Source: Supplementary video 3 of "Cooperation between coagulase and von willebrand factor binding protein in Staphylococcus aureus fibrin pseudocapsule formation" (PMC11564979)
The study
S. aureus secretes two proteins, Coa and vWbp, that activate host prothrombin so that fibrinogen is turned into fibrin. The authors compare wild type with deletion mutants to ask what each protein contributes to fibrin in early biofilms.

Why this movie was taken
It is one of a set of time-lapses, one per strain. Bacteria constitutively express GFP from a plasmid (cyan). Fibrinogen labelled with Alexa Fluor 647 (red) was added to the medium, so red reports fibrinogen and fibrin made from it. Bacteria were put in wells preconditioned with BHI medium containing 50 % human plasma, left to settle, and imaged by confocal microscopy at 37 °C. Single panel; one image every 10 min, starting about 10 min after inoculation, up to 160 min. White scale bar, length not stated; no clock.

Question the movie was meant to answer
Does fibrin form in this strain, when, and where relative to the bacteria?

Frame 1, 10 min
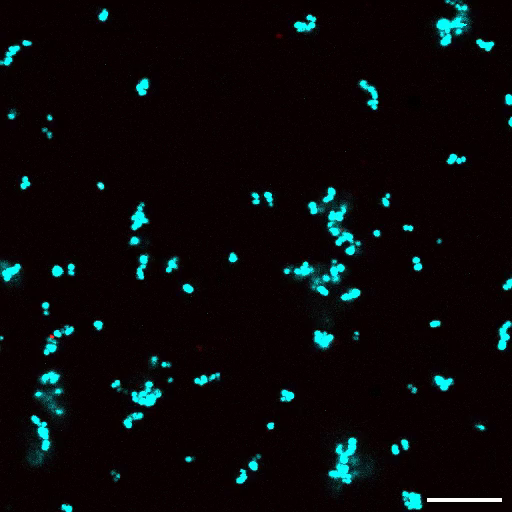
*Staphylococcus aureus* cocci have settled onto a plasma-conditioned surface and not yet built any detectable fibrin. Each bacterium can secrete coagulases, Coa and vWbp, which are known to insert into host prothrombin and switch it on without the usual proteolytic cleavage. The resulting complex, staphylothrombin, clips soluble fibrinogen into fibrin, which polymerises into fibres. Surface adhesins such as clumping factor A also bind fibrinogen and fibrin, so a biofilm can scaffold itself with host protein. The plasma supplies the prothrombin. The strain is not labelled: if it is wild type, either protein could contribute; if it lacks vWbp, any coagulase-driven fibrin would depend on Coa.

The GFP-expressing cells sit as singles, pairs, short irregular strings and small clusters, as expected when daughters stay attached after division; plasma-induced clumping may add to this. Hazy GFP around the larger clusters probably comes from cells stacked above the focal plane. Labelled fibrinogen gives only a few isolated specks, one of them touching a small cell group, with no fibres and no visible coat on the cells. Dispersed soluble fibrinogen may simply be too dim to register here, so this is the pre-clotting baseline: coagulase has probably not yet accumulated enough to act visibly.

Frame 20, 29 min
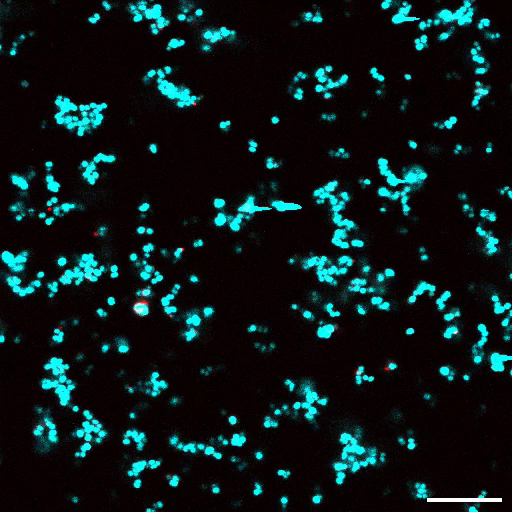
The bacteria are colonising the surface much faster than they are clotting it. The GFP-expressing population has roughly doubled or more in about 20 min, with whole clusters appearing on previously bare surface. Division alone is unlikely to do this, since *S. aureus* typically needs 20-30 min per doubling even in rich medium, so most newcomers probably settled from the medium, with division enlarging existing groups.

Labelled fibrinogen now forms more small deposits, nearly all touching cells. Some, including the speck beside one cell group seen at the start, stay with their groups between images, which suggests attachment. One newly appeared compact body carries strong fibrinogen signal overlapping and capping its GFP. It may be a coated clump that landed, or a damaged or autofluorescent particle.

Surface adhesins binding fibrinogen could explain these deposits, as could the first coagulase-made fibrin; the label cannot separate them. No fibres extend between cells, and most bacteria remain visibly uncoated.

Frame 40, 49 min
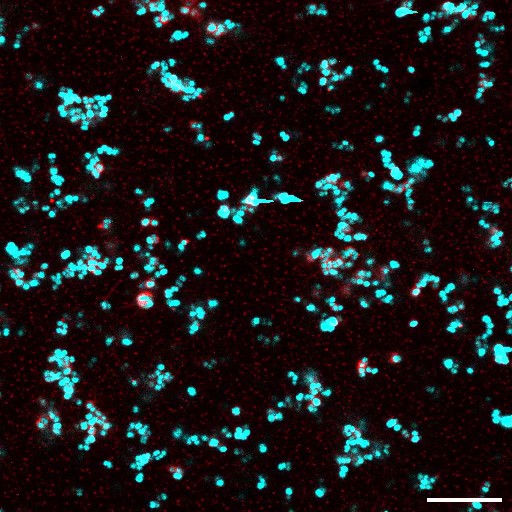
The bacteria are now gathering fibrinogen-derived material around themselves, and the first fibrin is probably forming. Weak deposits appear within several clusters by about 39 min. By 49 min labelled fibrinogen outlines individual cocci and fills the crevices of many groups, while others stay almost bare. Secreted coagulase should be most concentrated inside a cluster, and surface adhesins there would hold the product, so cell-associated clotting fits this pattern; adhesins binding unclotted fibrinogen could still contribute.

A few faint, thin, straight streaks already run over the bare surface by about 39 min, some near the strongly labelled body, and may be the first fibrin fibres. That body has stayed in place and its halo has strengthened, favouring a coated clump. Fine fibrinogen specks also begin to dot the cell-free surface at about 39 min and cover it by 49 min. They keep their positions between images, so they are anchored deposits, possibly adsorbed fibrinogen or small fibrin aggregates, rather than drifting material.

Most groups persist and only a few cells or small groups join, so colonisation has slowed. Sustained rapid division would have continued adding cells, which supports settling as the main source of the earlier jump.

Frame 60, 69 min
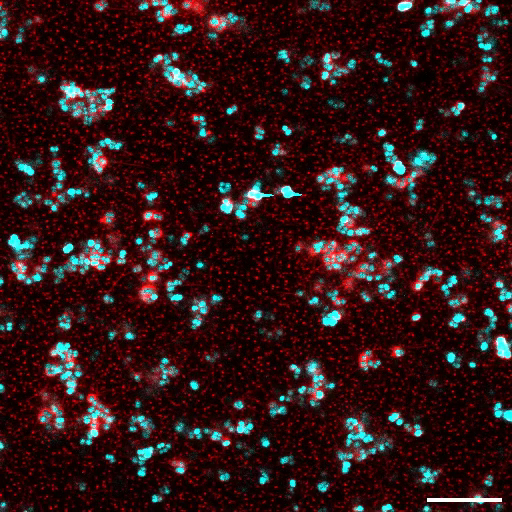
The bacteria are strengthening the fibrin-like coat around existing groups rather than weaving a network between them. Fibrinogen-derived signal rises by about 59 min and again by 69 min, filling crevices and forming rims in clusters that were already labelled and spreading into nearly bare ones, such as the large compact cluster. Some cells and pairs stay almost uncoated, so deposition is uneven. Coagulase trapped in crowded groups, with adhesins retaining its product, would explain this; differences in adhesin or coagulase output are also possible.

The strongly labelled body now resolves into several cocci inside a shell, confirming a coated clump. Faint streaks remain sparse. Specks on the cell-free surface brighten too, probably as fibrinogen or small fibrin aggregates accumulate, although a focus or display change could raise both signals.

The groups hold their arrangement with little net growth. Their weaker GFP probably reflects bleaching, focus or limited oxygen for GFP maturation, rather than cell loss.

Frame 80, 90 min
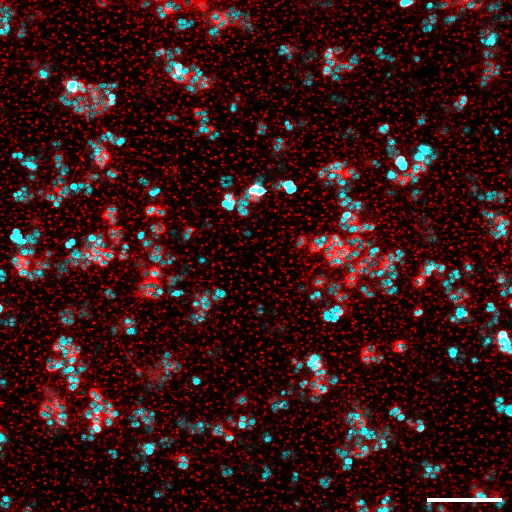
The bacteria keep thickening fibrin-like material around their groups, and the coats are beginning to merge into shared deposits. Most of the rise in fibrinogen-derived signal comes by about 79 min; by 90 min the total is nearly level, but labelled material has spread over more of the broadest colony. It fills much of the large compact cluster and bridges neighbouring groups in the broadest colony, while the coated clump's shell joins material around adjacent cells. Several deposits now extend slightly beyond the GFP-expressing cells, with faint hair-like streaks at some edges, probably fibrin fibres. No network spans the open surface.

Continued staphylothrombin activity in crowded groups would explain this. In collagen gels with fibrinogen, Coa makes a colony-hugging fibrin pseudocapsule and vWbp a more extended meshwork [PMC3257306]; this pattern fits Coa activity, but cannot identify the strain.

Some isolated cells remain bare. Many cocci resolve into tight pairs and tetrads, so division probably continues, although a focus change could sharpen or dim individual cells. The specks on open surface brighten by 79 min and then dip slightly, while the colonies' excess over that surface grows by about a fifth in all, so the coat growth is not simply a brighter display.

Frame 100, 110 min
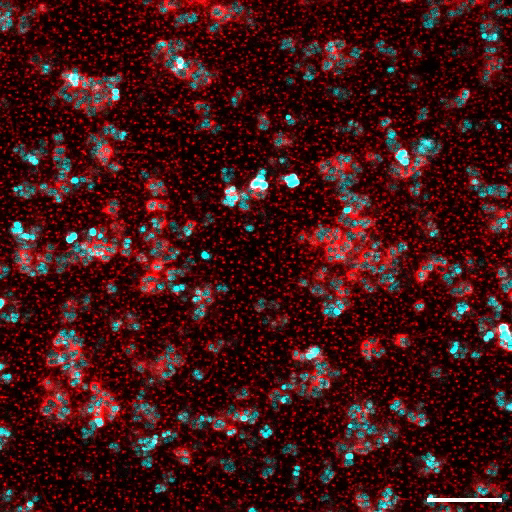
The bacteria are now growing inside the fibrin-like material they have gathered, and coated groups are fusing into larger, shared aggregates. In the broadest colony, fibrinogen-derived signal spreads from the densest core into the neighbouring arm and toward the lower edge, and most cocci there now sit within it. Adjacent colonies elsewhere are also joined more continuously by coated cells. The change is gradual, as expected if staphylothrombin keeps converting fibrinogen while adhesins hold the product close.

Cocci fill gaps within existing groups, many as tetrads, and one strongly GFP-expressing pair has become a four-lobed group. Division in place probably drives this more than settling, although reorientation or focus could reveal extra cells. Weaker GFP in many embedded cells could reflect bleaching, focus or oxygen limitation.

Specks on open surface also brighten, so part of the rise may be focus or display, but the spread around colonies is local. Fibres remain faint and sparse, with no spanning network, and some small groups stay nearly bare.

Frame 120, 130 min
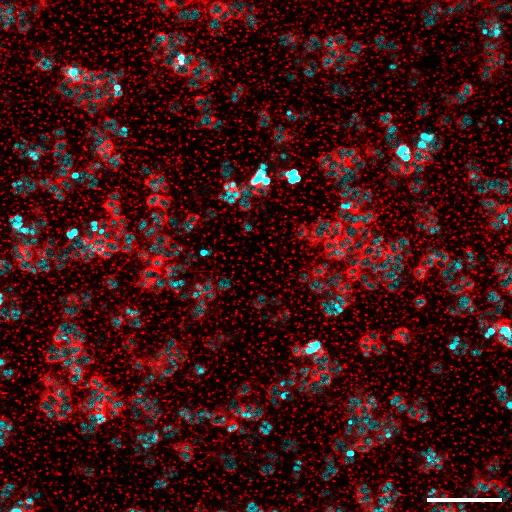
The bacteria are still multiplying inside their coated groups, but the fibrin-like material has stopped increasing and is rearranging into a honeycomb around them. In the broadest colony, the arm beside the dense core packs with more small cocci, and labelled rims run between pairs and tetrads through most of the mass. This fits division in place within material that adhesins hold at the cell surface. A slight focus change may also sharpen the rims, since one hazy cluster now resolves into separate cells. Total fibrinogen-derived signal over the colonies is flat to slightly lower than at 110 min, and the labelled area of the broadest colony no longer grows, so new clotting has become slow or is offset by bleaching of the label.

GFP weakens in most embedded cells while their rims persist, so they are still in place; bleaching, oxygen limitation or lower expression could explain it. By contrast, the very bright four-lobed group stays four-lobed and almost bare. It is probably dividing slowly, and may retain little coagulase or fibrin.

Faint streaks remain sparse and no network crosses the open surface, so clotting stays mainly cell-associated.

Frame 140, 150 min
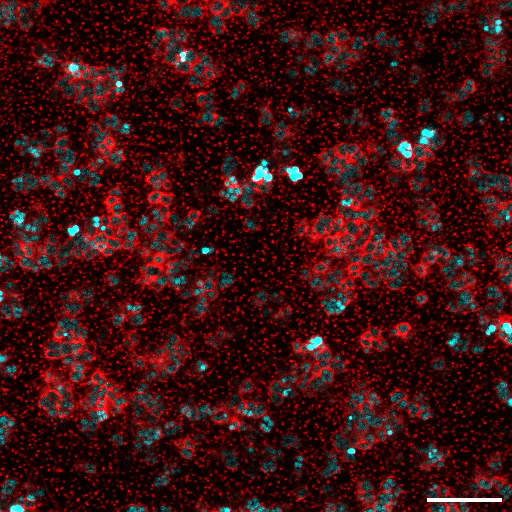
The bacteria keep dividing inside coats that no longer gain material: the fibrin-like signal sharpens into thin walls around the cells without growing. In the broadest colony, fibrinogen-derived rims become more continuous through the core while its outline hardly changes. Many rims enclose a pair or tetrad as one unit, with little signal between the daughters. Division within an existing coat would produce this, since a new septum stays inaccessible to adhesins and fibrin until the daughters separate; focus may also sharpen the rims.

GFP dims further in many embedded cells, but their outlines and rims remain, arguing against dispersal or widespread lysis. A few strongly GFP-expressing groups gain or separate lobes, probably by division or reorientation, while the almost bare four-lobed group still shows no clear division.

Faint streaks persist at some colony edges, but no network crosses the open surface. Fibrinogen-derived signal over the colonies has drifted down slightly rather than up, so net deposition has stalled, perhaps through limited substrate, prothrombin or access to crowded cells; bleaching of the label could hide a slow gain.

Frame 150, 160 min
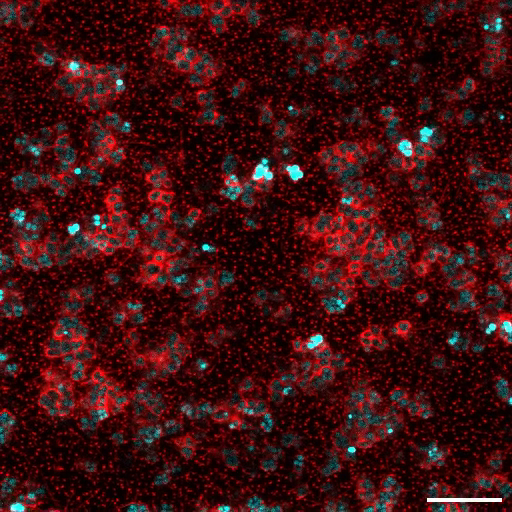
The coated colonies have almost stopped changing: over these last 10 min the fibrin-like rims, colony outlines and faint edge streaks persist, with no clear gain. Net deposition is therefore slow, and the coat holds its form as cells keep their places within it.

The one clear event is the loss of a strongly GFP-expressing pair from an upper colony, while its coated neighbours stay put and their rims now show where it sat. The pair probably detached from on top of the colony; lysis with GFP release, or a move out of focus, is also possible. The four-lobed group remains undivided and nearly bare.

Overall, this strain gathers fibrin-like material from about 40-50 min, around and between cocci rather than as a mesh across the surface. Clotting is the likelier source than adhesin-bound fibrinogen, because in plasma biofilms labelled the same way a mutant lacking both Coa and vWbp formed no fibrin [PMC10311078]. The cell-hugging coat fits Coa activity, which both the wild type and the vWbp-deficient strain have, so the coat alone does not show whether vWbp is missing.

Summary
*S. aureus* can clot host protein around itself: secreted coagulases are known to activate prothrombin, the complex turns fibrinogen into fibrin, and surface adhesins hold the product. At 10 min the cocci sit as singles, pairs and small clusters with almost no labelled fibrinogen. By 29 min the GFP-covered area has grown about 2.5-fold, too fast for division alone, so settling probably dominates. Fibrinogen-derived material outlines cells in some clusters by 49 min. It thickens steeply to about 79 min, then more slowly, bridging neighbouring groups, and stops increasing at about 110 min. After that the existing signal sharpens into a honeycomb around most cocci in the larger colonies, while pairs and tetrads keep filling them, consistent with division inside the coat. Net deposition has therefore stalled, perhaps through limited substrate or prothrombin, although bleaching of the label could hide a slow gain. GFP weakens in most embedded cells although their rims persist, which argues against widespread lysis or dispersal. Bleaching, low oxygen or dilution by growth could explain the dimming.

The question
The movie answers most of it. When: fibrinogen-derived material is weak within clusters at about 39 min, evident at 49 min, strong by 79-90 min and level from about 110 min. Where: it lies around and between cocci, with only faint streaks and anchored specks on open surface and no network across it. Whether it is fibrin: likely. The label also reports adhesin-bound fibrinogen, but one companion movie, probably the strain lacking Coa, gains almost no signal over its cells relative to the open surface, whereas these colonies gain a great deal; and a mutant lacking both coagulases formed no fibrin in plasma biofilms labelled the same way [PMC10311078]. Which strain: unproven, and wild type is at least as likely as the vWbp mutant. Coats form in both, the other coated companion movie has far fewer surface specks, and if the three files follow the order of the video legends, this one is the wild type. The coat therefore points to Coa, but its cell-hugging form should not be read as the effect of losing vWbp.

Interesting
1. A strongly GFP-expressing minority looks bright and often nearly bare. The isolated group goes from two lobes to four at 90-110 min, then barely changes to 160 min. Display saturation hides part of its dimming, since its early glare shrinks by 90 min. Slow-growing cells could retain stable GFP and display few adhesins or little coagulase. Moderate confidence in the pattern, low in the cause. Test: track lineages with growth, viability and *coa* or *clfA* reporters.

2. Fibrin-like rims enclose pairs and tetrads as units, with little signal between daughters (130-160 min), and cocci keep multiplying there after the coat stops gaining signal. New septal wall may be inaccessible until daughters separate, so the coat would record division history. Moderate confidence; resolution may hide thin septal signal. Test: super-resolution imaging with pulse-labelled cell wall and adhesin mutants.

3. Fine specks dot the open surface from about 39 min, hold fixed positions and never join into a network. They are equally prompt and denser in the companion movie without coats, but late and sparse in the other coated one. They could be small fibrin aggregates made by diffusing vWbp, which would fit a wild-type strain here, or fibrinogen adsorbed to a plasma film that varied between wells; focus could also differ. Low confidence. Test: image cell-free wells and a Δ*coa* Δ*vwb* strain, with a prothrombin-binding inhibitor and a fibrin-specific antibody.

